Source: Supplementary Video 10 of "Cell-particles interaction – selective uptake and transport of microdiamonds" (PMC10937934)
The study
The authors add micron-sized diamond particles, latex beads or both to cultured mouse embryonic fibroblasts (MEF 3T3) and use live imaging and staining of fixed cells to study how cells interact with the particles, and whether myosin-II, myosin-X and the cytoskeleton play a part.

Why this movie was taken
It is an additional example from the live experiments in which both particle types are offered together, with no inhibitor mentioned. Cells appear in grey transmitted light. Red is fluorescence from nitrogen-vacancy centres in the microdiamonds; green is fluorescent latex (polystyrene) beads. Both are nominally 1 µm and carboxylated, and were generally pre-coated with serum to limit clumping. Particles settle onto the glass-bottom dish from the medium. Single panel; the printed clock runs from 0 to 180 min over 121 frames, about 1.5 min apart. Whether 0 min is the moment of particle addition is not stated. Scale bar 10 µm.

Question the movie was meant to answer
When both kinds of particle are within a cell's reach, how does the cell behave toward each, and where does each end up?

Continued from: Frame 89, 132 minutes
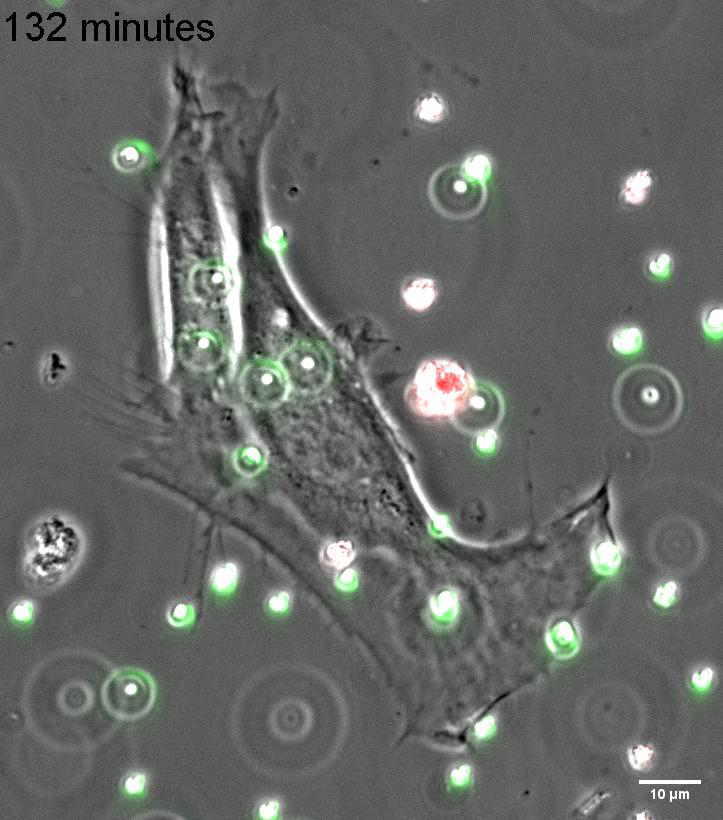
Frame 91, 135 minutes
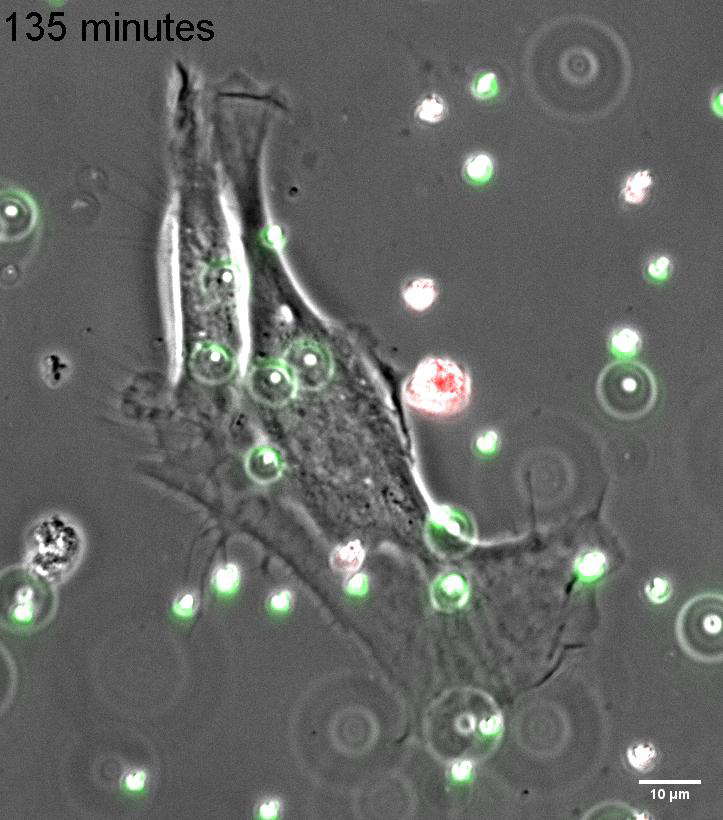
The fibroblast brings another contractile-edge ruffle up to the large diamond clump, in broader contact than its brief earlier touches. The fold reaches the clump by 133 minutes, and by 135 lies dark along the cell edge beside it. The clump shifts by less than 1 µm, so repeated touching has not captured it so far; its mass or its grip on the glass may resist.

On the side arm, the crumpled margin reopens. Its dark folds move inward by 133 while a thin lobe grows out, reaching about 5 µm past the bead by 135. That bead slides down the margin, then partly back, now inside the outline again, though not necessarily taken up. The second arm bead is gone by 133.

The bead on the lower lamella was retained: it moves about 3 µm toward the nucleus at roughly 1 µm/min and blurs slightly, suggesting dorsal cortical flow. The small diamond shifts 1–2 µm, and uptake remains unproven.

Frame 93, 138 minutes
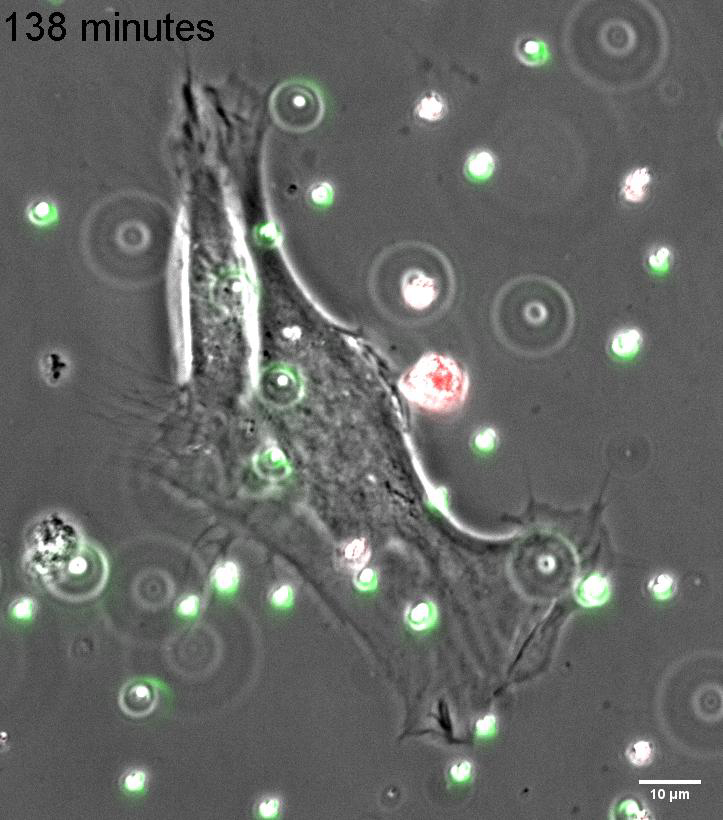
The fibroblast's hold on some latex proves loose. The lower-lamella bead reverses course, moving about 3–4 µm toward the lower fan by 136 minutes, then a similar distance sideways by 138. This weakens my suggestion of steady dorsal cortical flow; a slack tether or loose rolling fits better. One of the pair over the cell body is gone by 138, while another bead settles over the lower fan at 136 and is also gone. The arm bead slides about 4 µm down the margin by 136, then stays.

By contrast, the small diamond and its latex companion shift together about 1.5 µm, probably carried by the same patch of cortex.

The contractile ruffle thins, and by 138 the large clump has a point facing the cell. The cell may be tugging it, but its centre barely moves and simple rotation is possible. The upper and lower tips fold into dark ridges, probably through ruffling or local adhesion loss. Uptake remains unproven.

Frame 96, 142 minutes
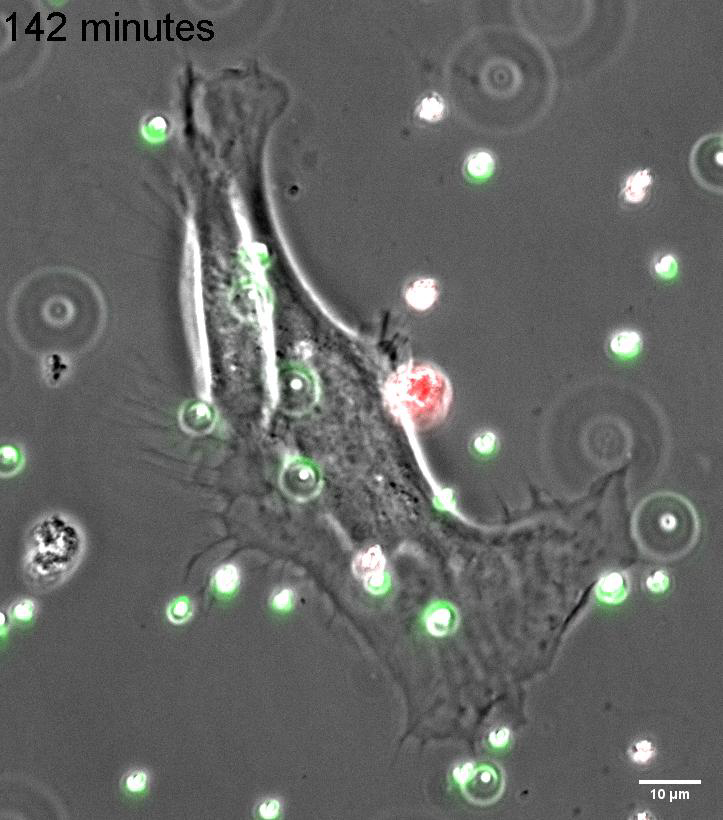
The fibroblast probably draws the large diamond clump to itself, correcting my earlier suggestion that its mass or grip on the glass might resist capture. The contractile edge raises dark, spiky ruffles beside the clump through 141 minutes while the clump barely moves. Within the next frame interval it shifts about 3 µm to overlap a nearly stationary edge. Such a sudden step suits retraction of an attached protrusion, with actin flow and perhaps myosin-II pulling until the grip on the glass fails. One step cannot exclude a loose clump rolling.

The small diamond and its latex companion move together again, about 2–3 µm, and close up. Two beads over the cell body shift about 2.5 and 5 µm as the neighbouring cell moves the same way, so some of this may be whole-cortex displacement. The upper-edge bead leaves the margin by 142; a blurred bead about 5 µm inward may be it.

The upper tip unfolds into a smooth lamella and the side arm respreads, its bead staying at the margin. Uptake remains unproven.

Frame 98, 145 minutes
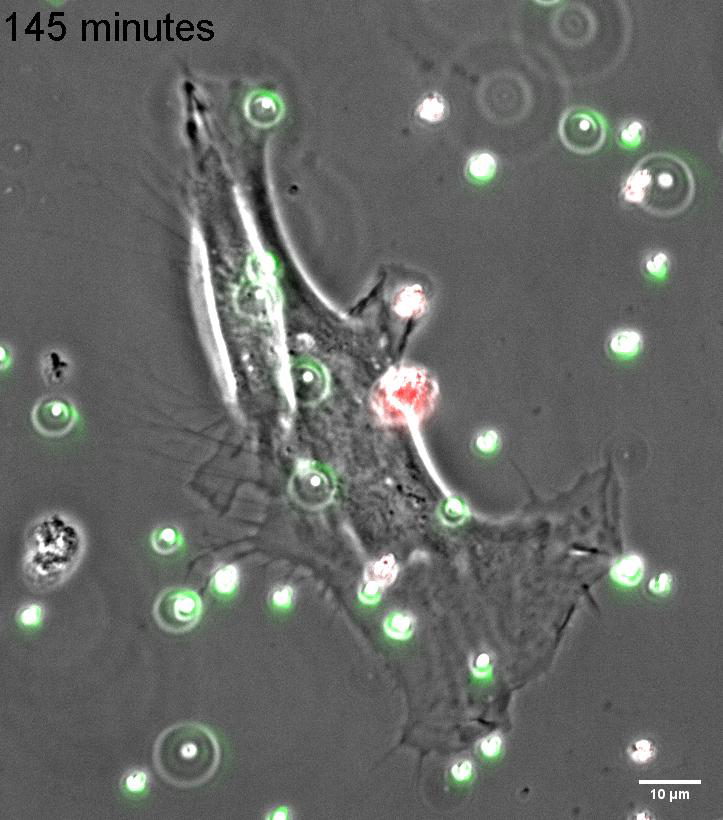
The fibroblast throws a broad new lamella from its contractile edge around a second diamond clump. Dark spiky folds bunch just short of it at 144 minutes; by 145 they have opened into a thin, ribbed sheet extending about 10 µm from the edge and past the clump. In that same interval the clump, still until then, shifts about 2 µm toward the cell, so adhesion to the protrusion and rearward pull are likely, probably through actin flow; which came first falls between frames. The large clump moves another 2–3 µm inward by 144 and then holds, which makes loose rolling less likely.

Latex on the side arm rides its margin about 8–9 µm outward by 144 and roughly 5 µm back by 145, still tethered to a fluctuating edge. The lower-lamella bead slides about 6–7 µm toward the small diamond, mostly by 144, again without steady inward transport. The small diamond moves 2–3 µm inward while its latex companion swings toward the margin, so the pair is less rigidly coupled than I suggested. The upper tip crumples again. Uptake remains unproven.

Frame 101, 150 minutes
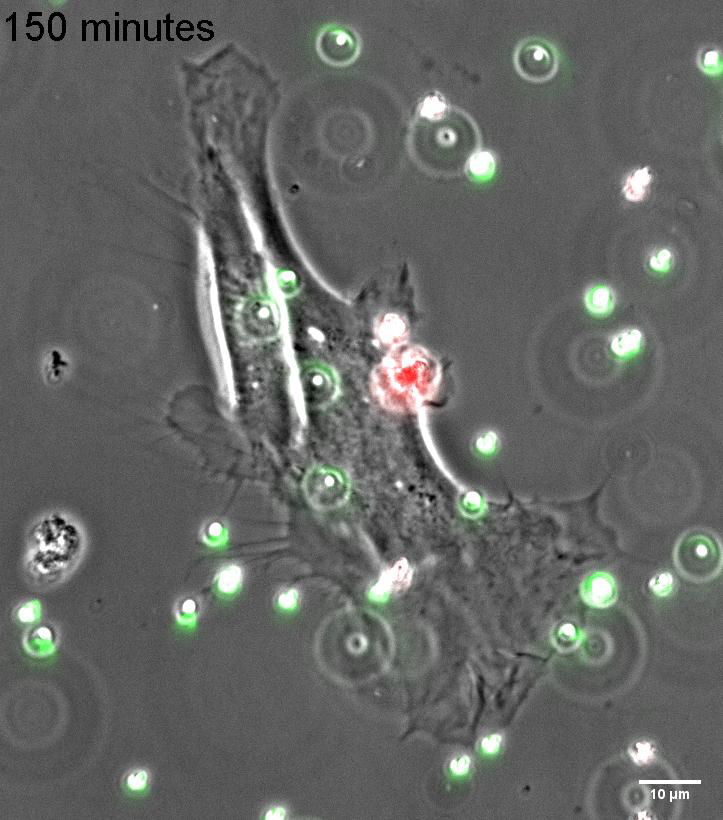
The fibroblast reels in the second diamond clump as the lamella around it collapses. The sheet crumples into spiky folds by 147–148 minutes while the clump moves nearly 6 µm inward, about 2 µm in each frame interval, and halts beside the large clump. Movement coupled to the withdrawing membrane strengthens the case for adhesion and actin-driven retraction; myosin-II may contribute. The large clump drifts about 3 µm along the edge to meet it. By 150 dark folds lie on its outer side, so the cell may be wrapping it.

Latex again has mixed fates. The arm bead probably rides its retracting margin about 6 µm inward after 148, and the contractile-edge bead slides about 3 µm toward the arm. The lower-lamella bead apparently slips about 9 µm toward the fan by 148 and is gone by 150, so its earlier retention was temporary. Another bead touches the large clump only at 147.

The small diamond and its companion shift 2–3 µm together. The upper tip unfolds while the lower fan crumples. Uptake remains unproven.

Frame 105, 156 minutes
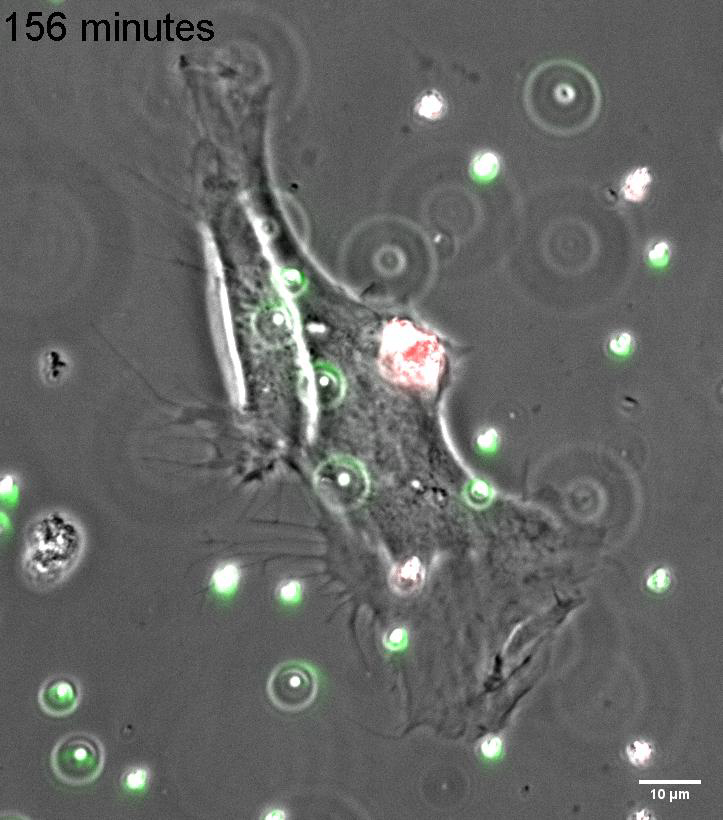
The fibroblast gathers its two diamond clumps into one compact mass. A thin web with dark points spreads past them by 153 minutes and draws into a fold along their outer side by 154. The next interval brings the main step: the large clump shifts about 3 µm against the second, and the cell edge now curves closely around both. Collapse of attached membrane, driven by actin flow and perhaps myosin-II, could press them together, though the clumps may also have rotated. Being wrapped in outline still does not prove uptake.

On the opposite side the cell pulls away from latex. The thin lamella between the neighbour and the small diamond withdraws into a fan of probable retraction fibres, leaving the old bead row on the glass: its brightest member ends about 16 µm from the edge, and the outermost bead is gone by 156. The small diamond, once next in that row, instead moves about 3 µm with the cell.

Other latex is lost too. The arm bead, probably held since 126, is gone by 154 as its margin folds. The small diamond's companion slips away, mostly after 154, ending about 10 µm off; the two were not firmly joined. Three beads over the cell bodies shift 1–3 µm along with the cell–cell boundary, suggesting shared cortical displacement.

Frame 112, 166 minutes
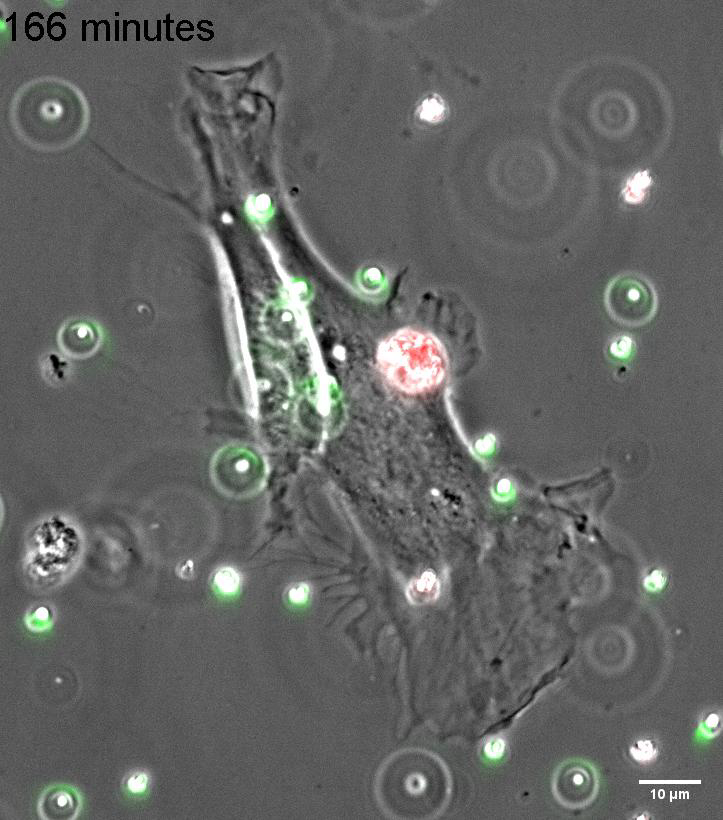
The fibroblast consolidates its diamond cargo into a round mass about 11 µm across. The corners still present at 157 minutes are lost by about 162, while the mass moves little and stays just inside the edge. A tightening wrap of membrane and cortical actin could press it into shape, but the smaller clump rolling over or beneath the larger one, settling or a focus change could round the outline too. By 166 a thin, ribbed lamella, probably actin-driven, extends about 5 µm beyond the mass, placing it deeper within the outline; this still does not show that the membrane has sealed around it.

Latex remains less secure. The lower-left margin retreats further, to roughly 20 µm from the brightest bead left on the glass, with fibres still spanning part of the gap. The small diamond's former companion returns beside it at 160, then probably slides away across the lower lamella by 162 and cannot be followed reliably afterwards, whereas the diamond shifts only about 3 µm. The bead below the neighbour, probably the one captured at 78 and carried about 40 µm since, persists through 165 but is gone from there by 166. Two beads along the cell–cell boundary move about 2 µm with it.

The lower fan's folds unfold by 159, then its outer margin partly withdraws, while the upper tip reopens.

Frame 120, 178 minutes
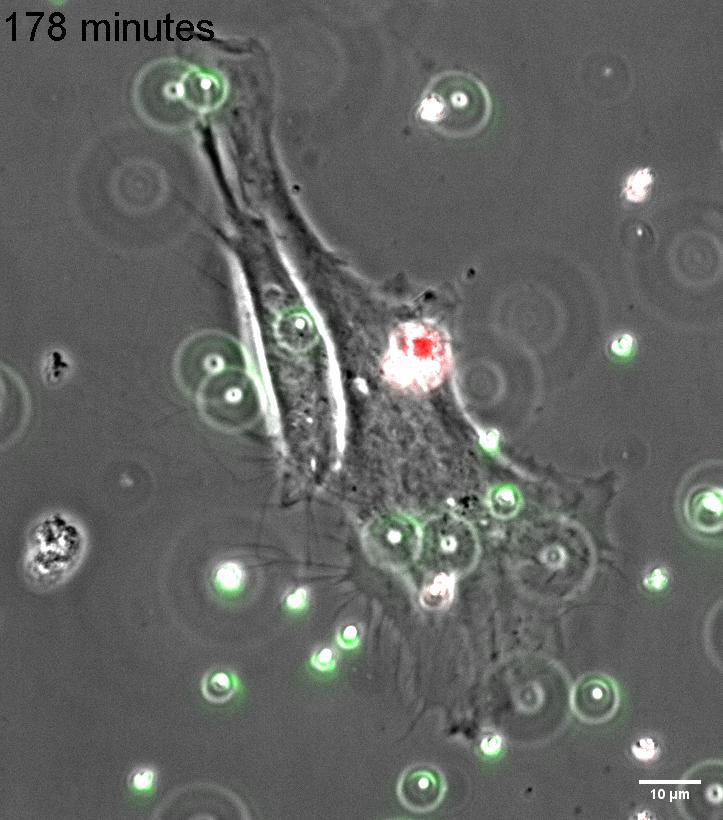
The fibroblast keeps its diamond mass while the lamella beyond it disappears. The ribbed sheet folds into a dark spiky ridge by 168 minutes and has largely collapsed by 171, leaving small ruffles, yet the mass shifts only 1–2 µm. So its deeper position at 166 was temporary, but the cargo does not depend on that sheet; firm attachment or engulfment would both explain this. The small diamond moves about 3 µm and stays inside the outline.

Latex turns over more. One bead touches the mass at 168 and is gone by 171; one on the cell–cell boundary leaves by 172; another below the neighbour persists from 168 to 177, then disappears from that site. Two beads lie near the contractile edge throughout, but for different reasons. One has sat at the same spot on the glass since about 55 minutes; the bulging edge has only now reached it, and does not move it. The other is probably the bead that settled below the nucleus at 55–57 and has travelled with the cell since, so latex can be retained. One more stays over the neighbour.

The side arm points almost to a bead on the glass at 171, then withdraws without moving it. The lower fan narrows, leaving threads, while the upper tip extends about 3 µm. Uptake remains unproven for both particles.

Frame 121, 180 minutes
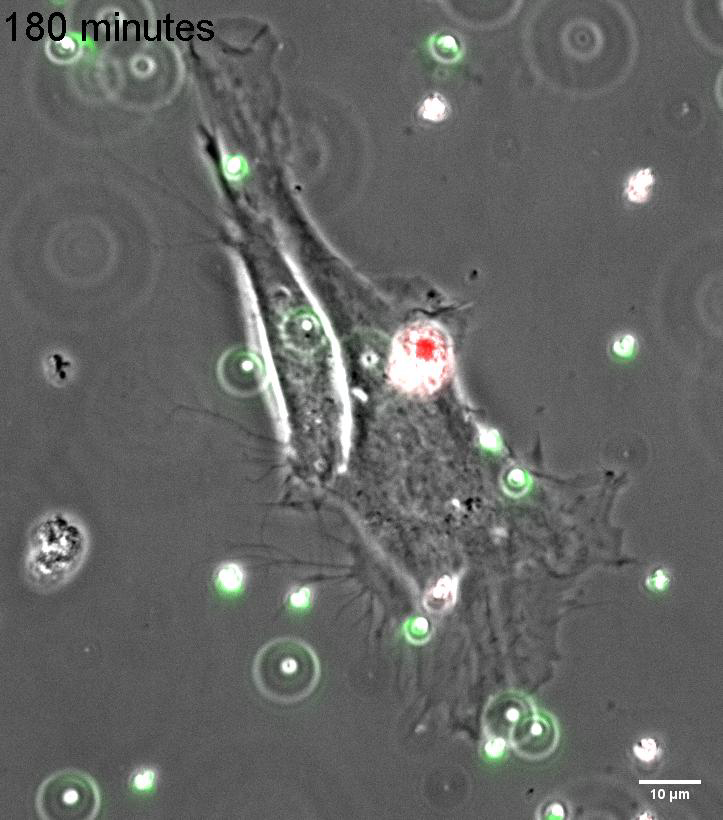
The fibroblast ends the recording still holding its diamonds while its latex continues to turn over. The compact diamond mass and the small diamond each shift less than 1 µm, even as a dark, spiky ruffle sharpens beside the mass, so local membrane remodelling does not dislodge them.

Two blurred beads over the lower cell body are gone from their places by 180 minutes. A sharper bead now sits beside the small diamond; it may be one of them or a loose bead from outside. Of the two near the contractile edge, the glass-bound one stays, while the cell-borne one slides about 4 µm toward it, so retention still allows movement. The neighbour also keeps its bead. The old latex row lies behind on the glass, its nearer bead about 14 µm and its brightest about 25 µm from the cell edge.

Over three hours, this cell kept every diamond it captured, but lost or left behind most of the latex it touched; probably one bead travelled with it for about two hours. The diamond clumps are larger, and some latex seems to grip the glass, so size, multivalent adhesion or glass adhesion could explain the difference as well as material. Actin-driven capture is likely, but myosin's role was not tested here, and complete uptake remains unproven for both.

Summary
A fibroblast samples its surroundings by extending actin-rich lamellae and ruffles, then folding or retracting them; particles that stick move with that membrane. Here the cell dragged a small diamond along its thin margin by 18 minutes, enclosed it in a temporary lobe at 33, and kept it for the rest of the recording. Latex arrived throughout. A few beads were carried inward, such as one captured at 78, but many slid, reversed or left, and the group over the nucleus broke up at 121–124. From about 94 minutes the lower-left margin withdrew from a row of latex beads, leaving them on the glass. On the contractile side, protrusions touched the large diamond clump from 127 minutes; it stepped inward by 142. A lamella spread around a second clump at 145 and drew it in by 150. The two became one round mass by about 162, still held at 180. Actin flow probably drives this: on Swiss 3T3 lamellipodia, attached beads move rearward at about 3 µm/min, slowed far more by blocking actin turnover than myosin-II (PMC5299216). In a companion recording with blebbistatin, cells still pile up diamonds, so myosin-II may assist but is probably not essential.

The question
The movie answers this partly. The cell contacts both particles, but keeps every diamond it captures: the small one from 0 to 180 minutes, and two clumps pulled in at 142–150. Most latex is lost or left. At 82 minutes the small diamond and a row of latex beads lay side by side at one margin; by 180 the diamond has moved about 19 µm with the cell, the remaining row beads only 2–3 µm. Another bead touching the contractile edge at the end has been fixed to the glass since about 55. Exceptions exist: one bead probably rides the cell from about 55 minutes to the end, about 20 µm, and another from 78 to 165. Diamonds out of reach stay on the glass. One cell, few diamonds and unequal sizes prevent a firm claim of material preference, and transmitted light cannot separate attached from internalised particles.

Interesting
First, diamond capture comes in sudden steps after repeated contact: lobes and spikes touch the large clump at 127, 130 and 133–135 minutes without moving it, then it steps 3 µm by 142. Force or adhesion may build until the grip on the glass fails. I am fairly confident of the timing, less of the mechanism. Faster imaging of labelled actin and myosin-II, with traction measurements or blebbistatin, would test it.

Second, two clumps become a round mass (154–162 minutes). A tightening actin-membrane wrap could compact them, but rolling or settling could too, so confidence is low to moderate. Confocal stacks with membrane and actin labels would show any wrap, and an outside-only particle stain would test its closure.

Third, latex beads resting on the glass met the same margin as the small diamond for over half an hour and stayed behind when it withdrew. I am confident of the movements, unsure of the cause: latex may bind the cell weakly, or the glass strongly, and the diamond may be bigger. Size-matched particles, with their grip on glass and on cells measured separately, would decide.

